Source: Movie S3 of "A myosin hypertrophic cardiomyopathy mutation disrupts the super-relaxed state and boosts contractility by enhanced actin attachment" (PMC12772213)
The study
The authors compare purified two-headed fragments (HMM) of human β-cardiac myosin, either wild type or carrying M493I, a relay-helix mutation that causes hypertrophic cardiomyopathy. They use gliding assays, bulk kinetics and single-molecule optical trapping to test what the mutation does to the motor.

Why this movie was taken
It is the mixed-motor condition of an in vitro gliding assay; companion movies show each myosin alone. There are no cells. A 50:50 mixture of wild-type and M493I myosin (10 µg/mL in total) is held on a coverslip by an antibody to a tail tag. The myosins are not labelled; the white objects are actin filaments (rabbit skeletal muscle) labelled with rhodamine-phalloidin, in buffer with ATP at 32 °C. Single panel, fluorescence. The methods give a camera rate of 30 Hz and background subtraction and smoothing for presentation; no clock is printed, and the movie's playback timing is not stated. Scale bar 10 µm.

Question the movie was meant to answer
How do actin filaments behave on a surface carrying equal parts wild-type and mutant myosin: do they move, how fast, and how smoothly?

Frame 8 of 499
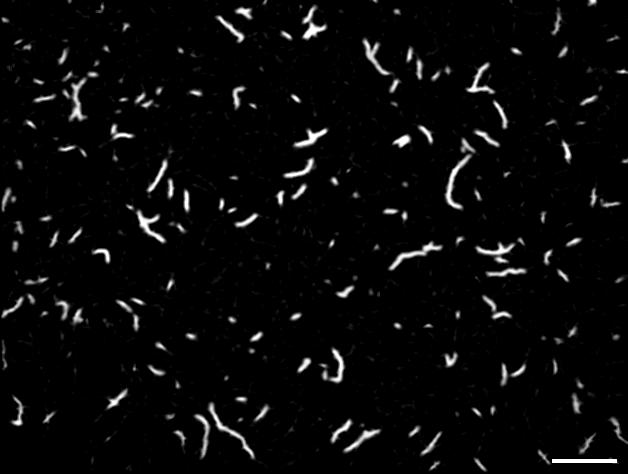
This is a cardiac contractile machine stripped down to motor and track. Unlabelled two-headed β-cardiac myosin fragments, half wild type and half M493I, are tethered by their tails to the coverslip, and only the phalloidin-stabilised actin is visible. In the known cycle, ATP releases a head from actin, hydrolysis accompanies re-cocking of the lever arm, and phosphate and ADP release accompany and follow the power stroke. The relay helix, where M493I lies, links the nucleotide site to the converter and lever arm. Fixed heads pull toward the barbed end, so a driven filament glides pointed end first. Because one filament can span many heads of both kinds, slowly detaching motors can brake faster ones; the mixture tests whether one type dominates the shared load.

At this moment many filaments, mostly about 1–4 µm long with a few near 8–10 µm, lie in sharp focus along the surface, probably held by several heads. Some are sharply bent, tighter than thermal flexing of such stiff polymers readily explains, so motors may be pinning or buckling them, though attachment during landing could do the same. Y and X shapes are probably overlapping filaments, since no branching protein was added. One frame cannot show whether they glide.

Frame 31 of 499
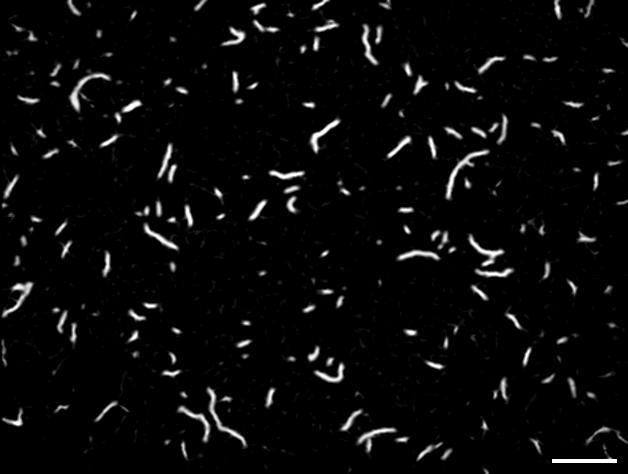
The mixed motors are driving sustained gliding: most filaments I can follow slide lengthwise about 1.5–3 µm over these 23 frames, without visible reversals or long pauses. Neighbours head in different directions, which excludes flow or stage drift and fits each filament being steered by its own polarity, presumably pointed end leading. The long curved filament advances at one end while its hooked rear is drawn forward and straightens. This track-following suggests that successive heads capture the leading part and guide the rest, so many bends record a turning path rather than a pinned filament. One short filament does curl into a tight C, perhaps because its tip was deflected or held.

Several Y and X shapes separate into independent filaments, confirming that they were overlaps. Wild-type and M493I heads together therefore do not stall the actin, but they probably slow it. Filaments cover about 0.1 µm per frame here, against about 0.31 µm on wild type alone and 0.09 µm on M493I alone in the companion movies. If all three were recorded at the same interval, which is not stated, the mixture moves almost at the mutant's pace.

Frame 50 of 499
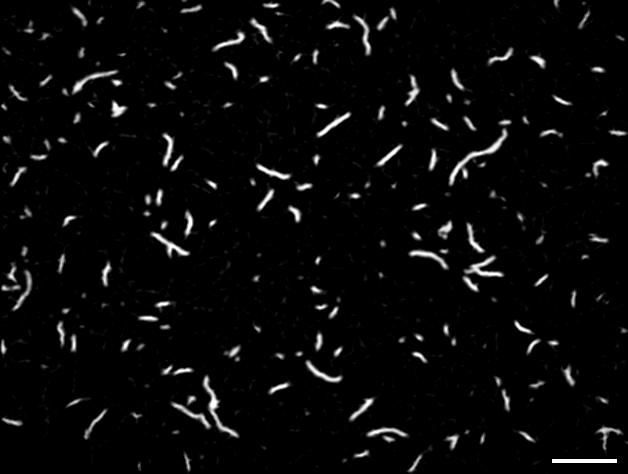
The mixed motors keep the actin sliding at a nearly even pace: filaments I can follow advance about 1–2 µm in 19 frames, similar per frame to before, without obvious stalling. Two almost parallel straight filaments glide in opposite directions, as expected if opposite actin polarities reverse the motion on the same motor surface.

The tight C opens as its filament moves on, so any hold on its tip was brief. The large hooked filament also straightens as it advances. A hook on one of the straight filaments proves to be a separate short filament: it leaves in the opposite direction, which argues against breakage, since fragments of one filament would share its polarity. The longest filament only seems to lengthen, having run into a neighbour coming the other way.

Even motion suggests that many heads average their forces, so neither myosin visibly causes stop-and-go gliding. A uniformly slowed pace would look equally smooth, so this evenness is no argument against braking by M493I.

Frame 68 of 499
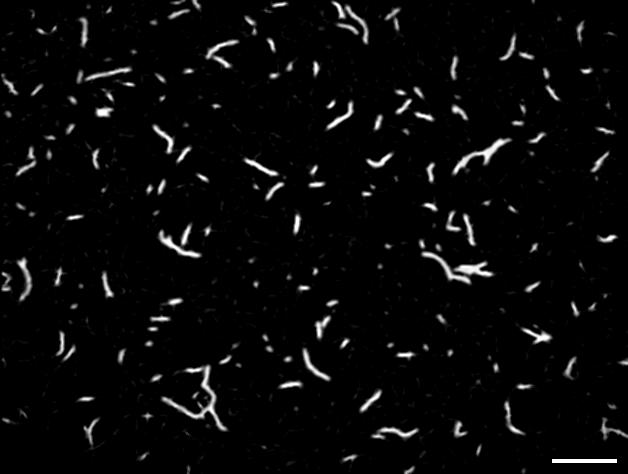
The mixed myosins go on pulling actin at about 0.1 µm per frame, with most traceable tail ends advancing 1.5–2 µm over these 18 frames, and the leading tip sets the course. The two nearly parallel filaments that glide in opposite directions show this best: each develops a bend only at its front end while its rear stays straight. Probably the short free tip ahead of the first bound head swings by thermal motion until another myosin catches it, and the attached heads then push the rest along that path. A front held by a slow or stuck head could also buckle, but both rear ends keep advancing without pausing.

Crossing filaments pass without stopping. One tangled cluster separates into individual filaments, while the longest shape becomes shorter and thicker, as expected if its two overlapping filaments are sliding past each other. M493I heads therefore cause no obvious pinning; a steady drag would show only in the pace, not as stalling.

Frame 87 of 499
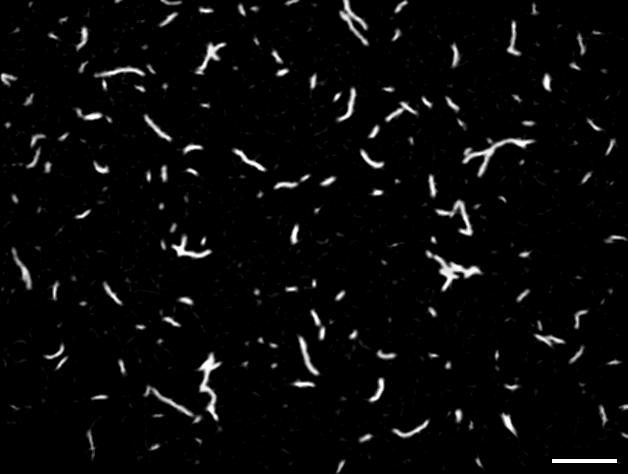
The mixed motors keep the pace unchanged, with most filaments sliding another 1.5–2 µm in 19 frames, again near 0.1 µm per frame. A zigzag filament shows track-following clearly: its bends stay at nearly the same places on the surface while its tail is drawn through them. The bends are therefore probably paths set by bound heads, not buckles travelling with the actin. Elsewhere leading tips keep turning, and one straight filament becomes curved as its front swings aside and its rear still advances.

The zigzag's neighbour slides away and opens the loop they formed, and the longest shape forks as its overlapping filaments slide in opposite directions. Another group becomes more compact as filaments converge, but they keep sliding, so bunching is not sticking.

If frames were 1/30 s apart, this pace would be about 3 µm/s, faster than wild-type β-cardiac HMM on an antibody surface at 32 °C (1.69 µm/s, PMC12597268), and the wild-type companion would run above 9 µm/s. Frames were therefore probably averaged or skipped. Near five frames per second would put wild type close to that published speed and this mixture near 0.5 µm/s. Equal, balanced motors should give a speed about midway between the two alone; this one lies close to M493I, as expected if mutant heads stay attached longer or resist more strongly.

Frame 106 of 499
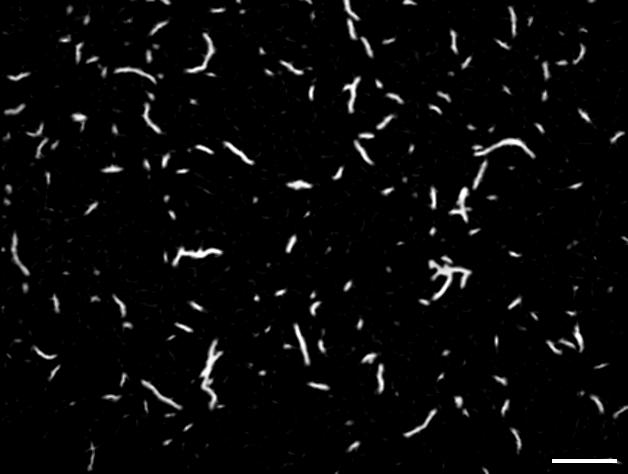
The mixed motors still move short and long filaments at about the same pace. Filaments from roughly 1.5 to 8 µm mostly slide another 1.5–2 µm in 19 frames, in small, even steps. In other gliding assays, too few available heads make short filaments slower or more erratic, so even the short ones here probably engage enough heads. A short filament should also sample the wild-type/M493I mix most unevenly, yet no class of obviously slow or halting ones appears; subtle differences would need tracking.

Track-following recurs: the zigzag's tail is drawn up through bends that stay nearly fixed, and a hooked filament straightens as its rear follows.

The forked shape has split, its straight arm leaving as an independent filament. Elsewhere a short filament slides over a longer one moving the opposite way, and their summed rhodamine signal makes a thick spindle. Even the tangled cluster keeps rearranging and extending new arms, so crossings do not lock the actin.

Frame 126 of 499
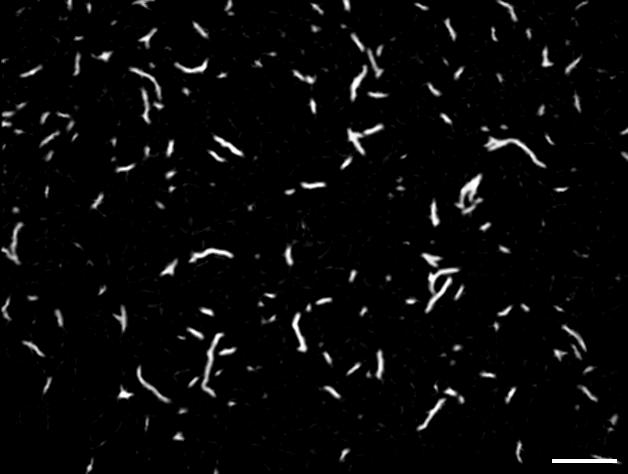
The mixed motors keep the same pace: filament ends I can follow advance about 2 µm in 20 frames. The new information is the lack of visible tearing. In other gliding assays, heads that stay locked to actin while their neighbours pull can buckle or sever filaments. Here, the apparent breaks look like overlaps coming apart. The thick spindle resolves into a long and a short filament leaving in opposite directions, and the bent horizontal shape does the same. A large C also appears to have been two filaments, because its arms glide apart along their own axes, whereas fragments of one filament would share a polarity and direction.

Steering still happens at the front: two straight filaments bend near their leading ends while their rears follow, and the zigzag's tail shortens past a stationary bend. One cluster opens while another pair folds into a narrow loop, its outer end still advancing. Long-lived rigor-like holding is therefore not evident, but a uniform drag from M493I remains possible.

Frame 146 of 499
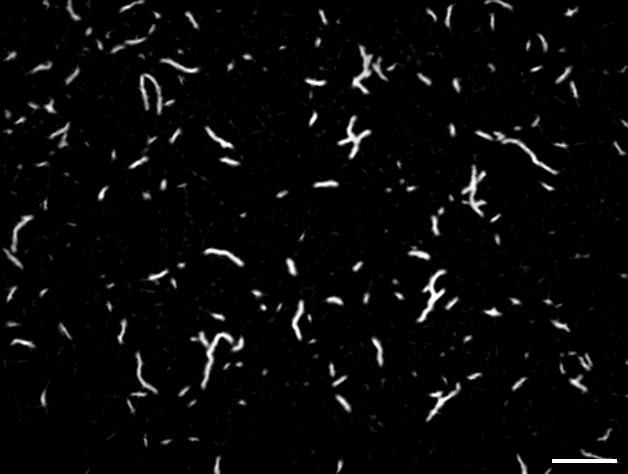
The mixed motors again slide actin about 2 µm in 20 frames, and filaments meeting at different stages of their runs keep rebuilding the clusters. The apparent hairpin is best explained as two filaments: one glides into the arch while the other leaves it, so the fold need not mean that one filament was forced into a tight U-turn. The tangled cluster opens from a closed loop into separating arms. The long filament's frayed end resolves as a neighbour slides out the opposite way.

The zigzag's leading part now turns over into a crook while its tail is drawn up past the old lower bend, so steering at the tip and pulling along the rear continue together. A curved filament also gives way to several short, dim pieces, which at first looks like tearing. It was two filaments that had run into each other head-on some 20 frames earlier, and they now pull apart in opposite directions; the pieces beside them were already gliding separately. Severing is therefore not needed here, and no lasting hold by either myosin is evident.

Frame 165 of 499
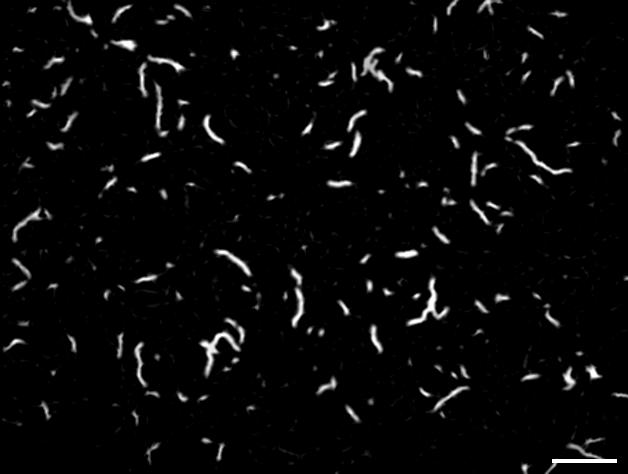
The mixed motors keep the actin gliding another 1.5–2 µm in 19 frames, and several crowded shapes now come apart into independently driven filaments. The hairpin's arms draw apart in opposite directions and its arch disappears. This confirms the two-filament reading: no single filament was forced round a tight U-turn. The X separates into three filaments, and a branched cluster separates into straight and curved ones that slide off along their own axes. Crossings therefore do not leave lasting links, and any actin–myosin attachments there turn over fast enough for filaments to slide past one another.

The long filament's front swings to one side while its rear follows, and the crooked zigzag still draws its tail upward, so steering remains at the leading tip.

The short, dim filaments that separated earlier now gather into two compact groups. Chance meetings of filaments with differing polarity explain this, since each enters along its own heading. Neither myosin shows a lasting hold, so any slowing by M493I is spread evenly along the filaments.

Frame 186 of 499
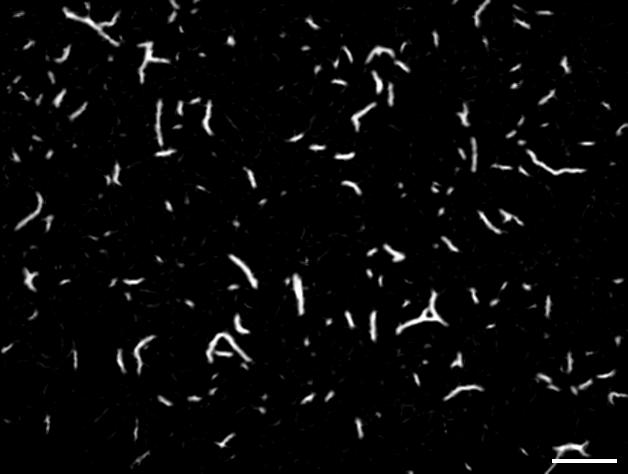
The mixed motors keep actin sliding about 2–2.5 µm in 21 frames, still near 0.1 µm per frame, and this interval tests tip steering well. One filament's leading end turns through roughly a right angle, and within these frames its whole length is drawn round the corner and straightens on the new heading, without a visible pause. Its formerly thick upper part seems to have included a short neighbour, which leaves the other way. The longest bent filament also advances at both ends through a nearly fixed bend.

The persistent tangle has now largely separated into individual filaments, so even this long-lived crowding was not permanent attachment. The two compact groups of short filaments likewise spread into several filaments heading different ways, as chance meetings of independent filaments should. New overlaps form meanwhile, including two filaments stacking into one thick bar. Neither myosin produces an obvious lasting hold.

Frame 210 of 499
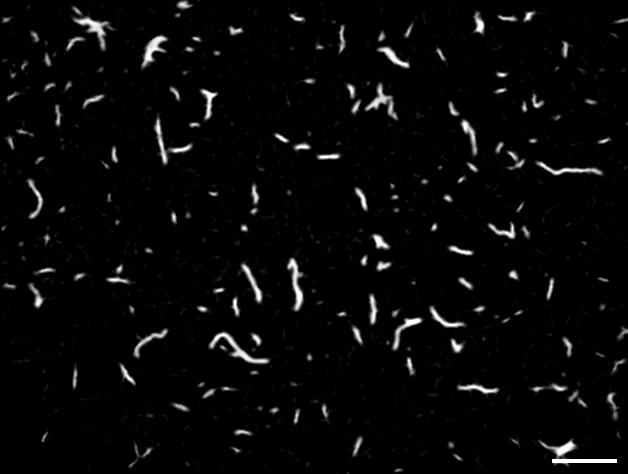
The mixed motors keep the actin gliding about 2.3–2.7 µm in 24 frames, still near 0.1 µm per frame. Across more than 200 frames there is no visible run-down, so ATP is probably not limiting and locked heads are not accumulating. Three short filaments, roughly 2–3 µm long, travel in near single file and keep almost the same spacing throughout. A speed difference of about a fifth would have shifted them visibly, so each probably engages enough heads to average out its local share of wild type and M493I.

The longest bent filament slides another 2.5 µm through its fixed bend, and the arched one is drawn over its crest as its front veers onto a new heading. The looped triangle opens into two curved filaments that leave in different directions, while the thick bar lengthens and thins as its stacked filaments slide apart. New clusters form meanwhile. Such uniformity weighs against intermittent holding, but not against a steady, shared drag.

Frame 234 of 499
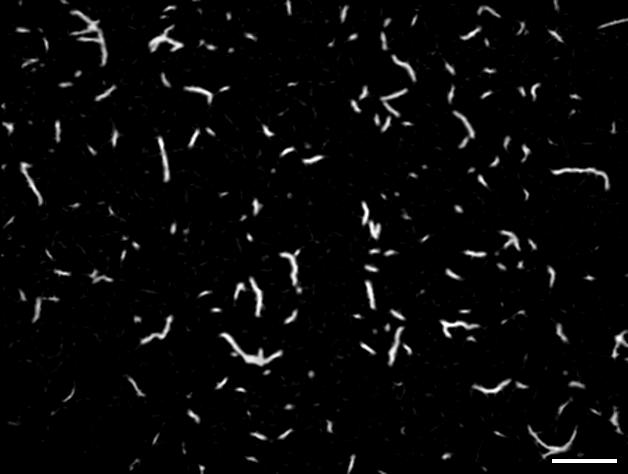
The mixed motors hold the same pace, about 2.3–2.8 µm in 24 frames, and their heads grip actin firmly enough to pull it through a turn without visibly slowing it. The longest filament has drawn its tail past its old bend while its front turns nearly a right angle onto a new heading. The arched filament has likewise left its crest behind, and its front now curves the other way.

The three single-file filaments still advance almost equally, but the first veers away from the other two. Their matched speed therefore does not depend on a shared heading, and each tip is probably steered by the heads it meets.

A short filament leaves one end of a thick bar while the rest slides the opposite way and forks at its far end. Opposite travel favours overlapping filaments over breakage. One dense cluster also opens into a wide U. Lasting rigor-like attachment remains unlikely; if M493I brakes the actin, it does so as a drag all filaments share.

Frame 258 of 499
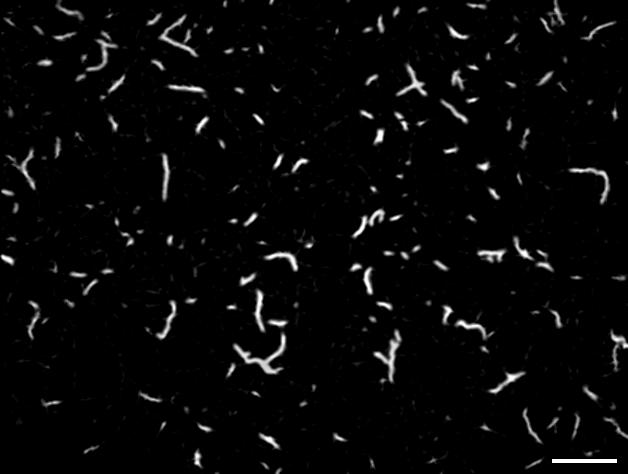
The mixed motors keep their pace, about 2.5–2.9 µm in 24 frames, and a small patch of surface drives actin both ways at once. Several short filaments line up side by side about 1–2 µm apart: the outer one glides one way while its neighbours slide the other, then one curls at its front and another leaves, with no visible slowing. In other work, the flexible tail of tethered HMM lets its heads swivel to suit either actin polarity, so the same mix of wild-type and M493I heads probably serves both directions.

The wide U was at least two filaments: its arms draw apart in opposite directions along the curve, the wrong pattern for a snapped filament. Elsewhere two filaments meet in an apparent sharp bend, then cross into a Y.

The longest filament slides 2.7 µm around its corner, matching a straight one nearby, so bending adds no visible drag.

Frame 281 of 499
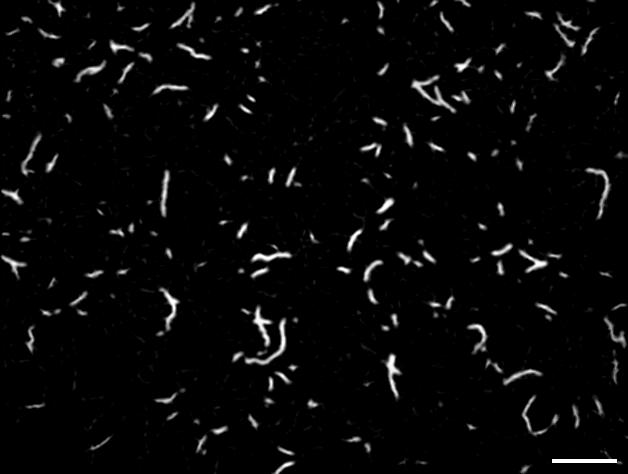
The mixed motors keep their pace, about 2.3–2.7 µm in 23 frames, and a right-angle crossing gives a clean test of whether contact brakes the actin. A short filament slides sideways across a longer one running perpendicular to it, turning an L into a T and then a cross. Each still covers roughly the usual distance, so neither is blocked. The heads probably attach and release quickly enough to let one filament ride over the other.

Near this crossing, a long filament leaves the branched U by climbing one arm, its tail following the curve as short neighbours depart separately. Elsewhere a wavy filament's front curls tightly round while its rear keeps feeding into the bend. The small hairpin becomes a thick, straight rod that glides away; it may be one filament straightening or two overlapping, but the tight bend does not persist.

Neither wild type nor M493I shows lasting holds.

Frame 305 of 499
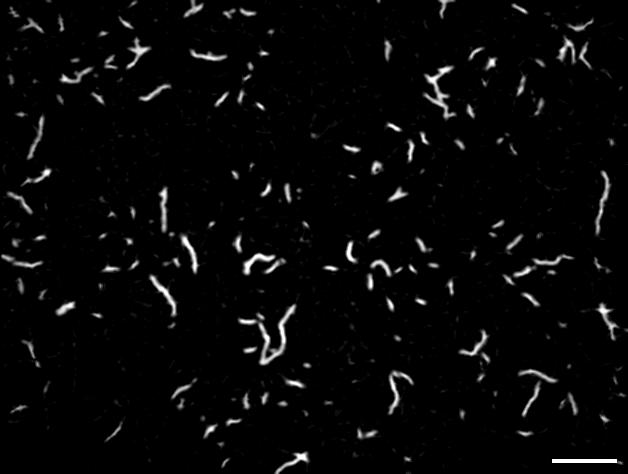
A new filament is being captured from solution by the mixed motors, the first landing I can follow clearly. A faint, blurred patch on empty surface sharpens at one spot, and a filament then extends from there to about 6 µm within roughly 12–16 frames. Polymerisation is unlikely with phalloidin-stabilised actin, and gliding at 0.1 µm per frame is too slow to expose that length. Probably a few heads caught one part, then more heads bound along the filament and drew the rest into focus while beginning to pull. Free heads therefore still bind new actin this late, though which myosin caught it is unknown.

Elsewhere the pace holds, about 2.5 µm in 24 frames. The new V is two filaments: one slides down to meet the departing tail of the long filament from the U. The thick rod left by the hairpin glides on and then forks at its front, so it was probably two filaments travelling side by side in the same direction. A branched upright shape opens into an arch whose two ends both advance outward, again favouring overlapping filaments over one bending.

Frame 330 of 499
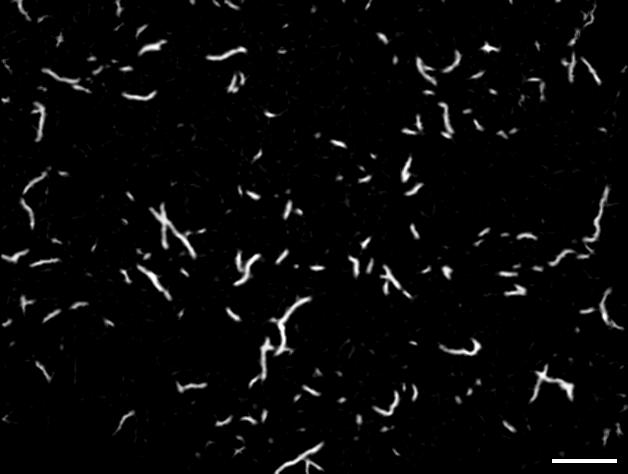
The newly captured filament is still being laid down on the surface by the mixed motors. Its leading part extends from about 6 to about 10 µm within some 15 frames, several times faster than gliding can carry it, while its tail advances only at the usual pace; after that its length stays steady. More heads are therefore probably catching the part that was still loose in solution. As it lengthens it passes across a straight filament to form an X, and neither visibly stalls.

The mixed motors keep their pace elsewhere, with traceable tail ends advancing about 2.3–2.7 µm in 25 frames, and a compact ring tests for pinning. In other gliding assays, a filament whose tip is held by a dead head can spiral in place. Here the ring, under 2 µm across, opens within about eight frames, and short filaments then glide apart from it, so it was probably a brief meeting of filaments, not a lasting hold.

The V confirms its two-filament reading: one arm climbs away while the other slides down. The arch likewise parts at its apex, its pieces leaving opposite ways along the curve, unlike fragments sharing one polarity.

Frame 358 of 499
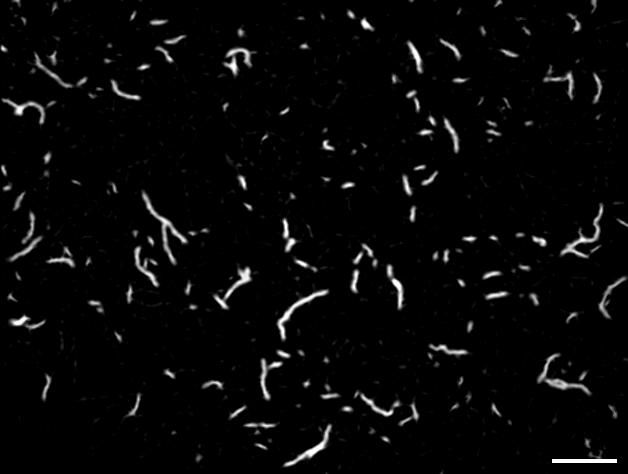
The heads can turn a single short filament almost back on itself while still pulling it forward. A filament about 2–2.5 µm long, gliding alone, bends at its front, curls into a C roughly 1 µm across within about 10 frames, then opens into an L as its tail keeps advancing into the turn at near the usual pace. No neighbour is visibly involved, so not every tight fold is an overlap. This curve is too tight for thermal bending to explain readily, so several heads probably forced and held it. A briefly held tip could have started the curl, but it did not become lasting pinning, and nothing shows whether wild type or M493I was responsible.

Elsewhere most filaments advance about 2.5–3 µm in 28 frames. The X becomes a Y as its two filaments slide in opposite directions, each covering the usual distance, so the crossing did not visibly brake them.

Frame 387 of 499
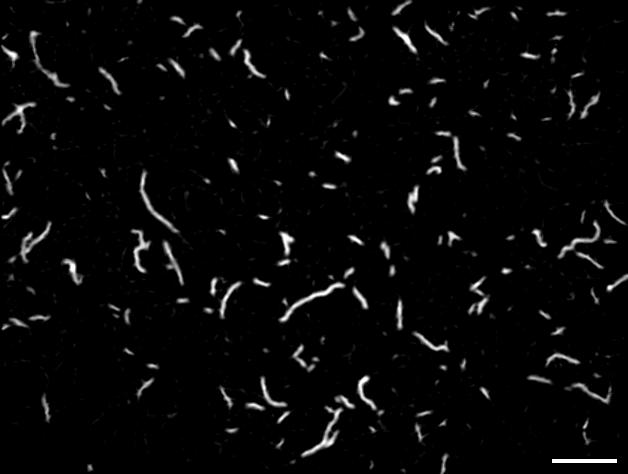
The mixed heads pull each filament in register from end to end. The large hooked filament shows this best: its front advances about 2.8 µm in 29 frames while its rear is drawn about as far along the old hook, which vanishes. Matching ends mean that little slack builds up, so no slow patch of heads is visibly holding back part of its length.

The short filament that folded into a C and then an L is now a straight rod, gliding on at about the usual pace but on a heading nearly opposite to its original one. Its tight curl was therefore a U-turn led by its front; actin's stiffness probably helped straighten it once the constraining heads let go. A second short filament elsewhere now folds at its front in the same way, so such turns recur. A straight filament also feeds into a right-angle turn at its front without its tail slowing.

The Y separates into two filaments sliding in opposite directions. A bent one also parts, but its short piece moves opposite to the longer one, favouring overlap over severing.

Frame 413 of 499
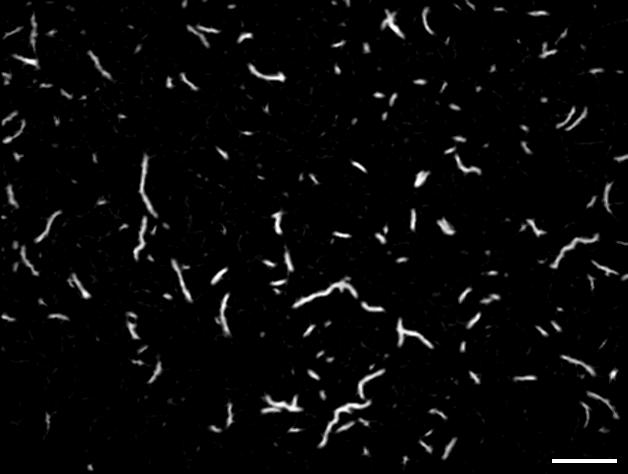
The mixed motors keep their pace, about 2.4–2.8 µm in 26 frames, and the longest central filament shows how a meeting can coincide with steering. As a short filament reaches its leading end from the side, the tip turns sharply into a new downward arm while the rear advances about 2.8 µm. The filament's total length stays nearly constant, so the arm is its own front. The neighbour may have nudged the free tip, or the next heads may have caught it at a new angle; the timing fits both. Meanwhile the short filament slides onto the bend, leaving only a small bump.

Nearby, another filament runs into the side of one gliding past, forming a T. Its tip has just reached the far edge of that neighbour, having advanced about as far as its tail, so it is probably crossing rather than jamming.

Near the lower centre, a long filament's front comes up behind a short one gliding ahead of it, and the two now look like one long zigzag. The S-shaped filament also draws its hooked tail through the bend. Lasting holds remain absent.

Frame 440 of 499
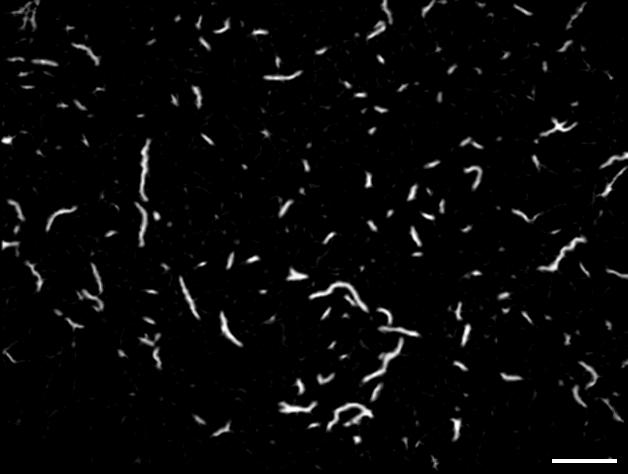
The mixed motors keep their pace, about 2.6–3 µm in 27 frames, and an apparent break turns out to be two filaments parting. The zigzag near the lower centre loses a piece of about 2.5–3 µm at its leading end. That piece matches the short filament that was already gliding ahead before they joined, and it keeps its steady course. The long filament behind keeps its own length of nearly 10 µm, but its front swings down into an arch, so the two tips probably met different heads. Same-direction travel alone therefore does not prove severing.

The T becomes a cross: the tip emerges on the far side as its neighbour slides down. The neighbour then meets an S-shaped filament head-on, and the overlap looks like one long filament. The short filament at the central bend also passes through.

The long vertical filament hints at uneven load. Its front covers about 2–2.5 µm while its rear covers about 3 µm, and small kinks form just behind the tip. In other assays a slowing tip and a kink can precede breakage (PMC4995457), but this filament stays whole.

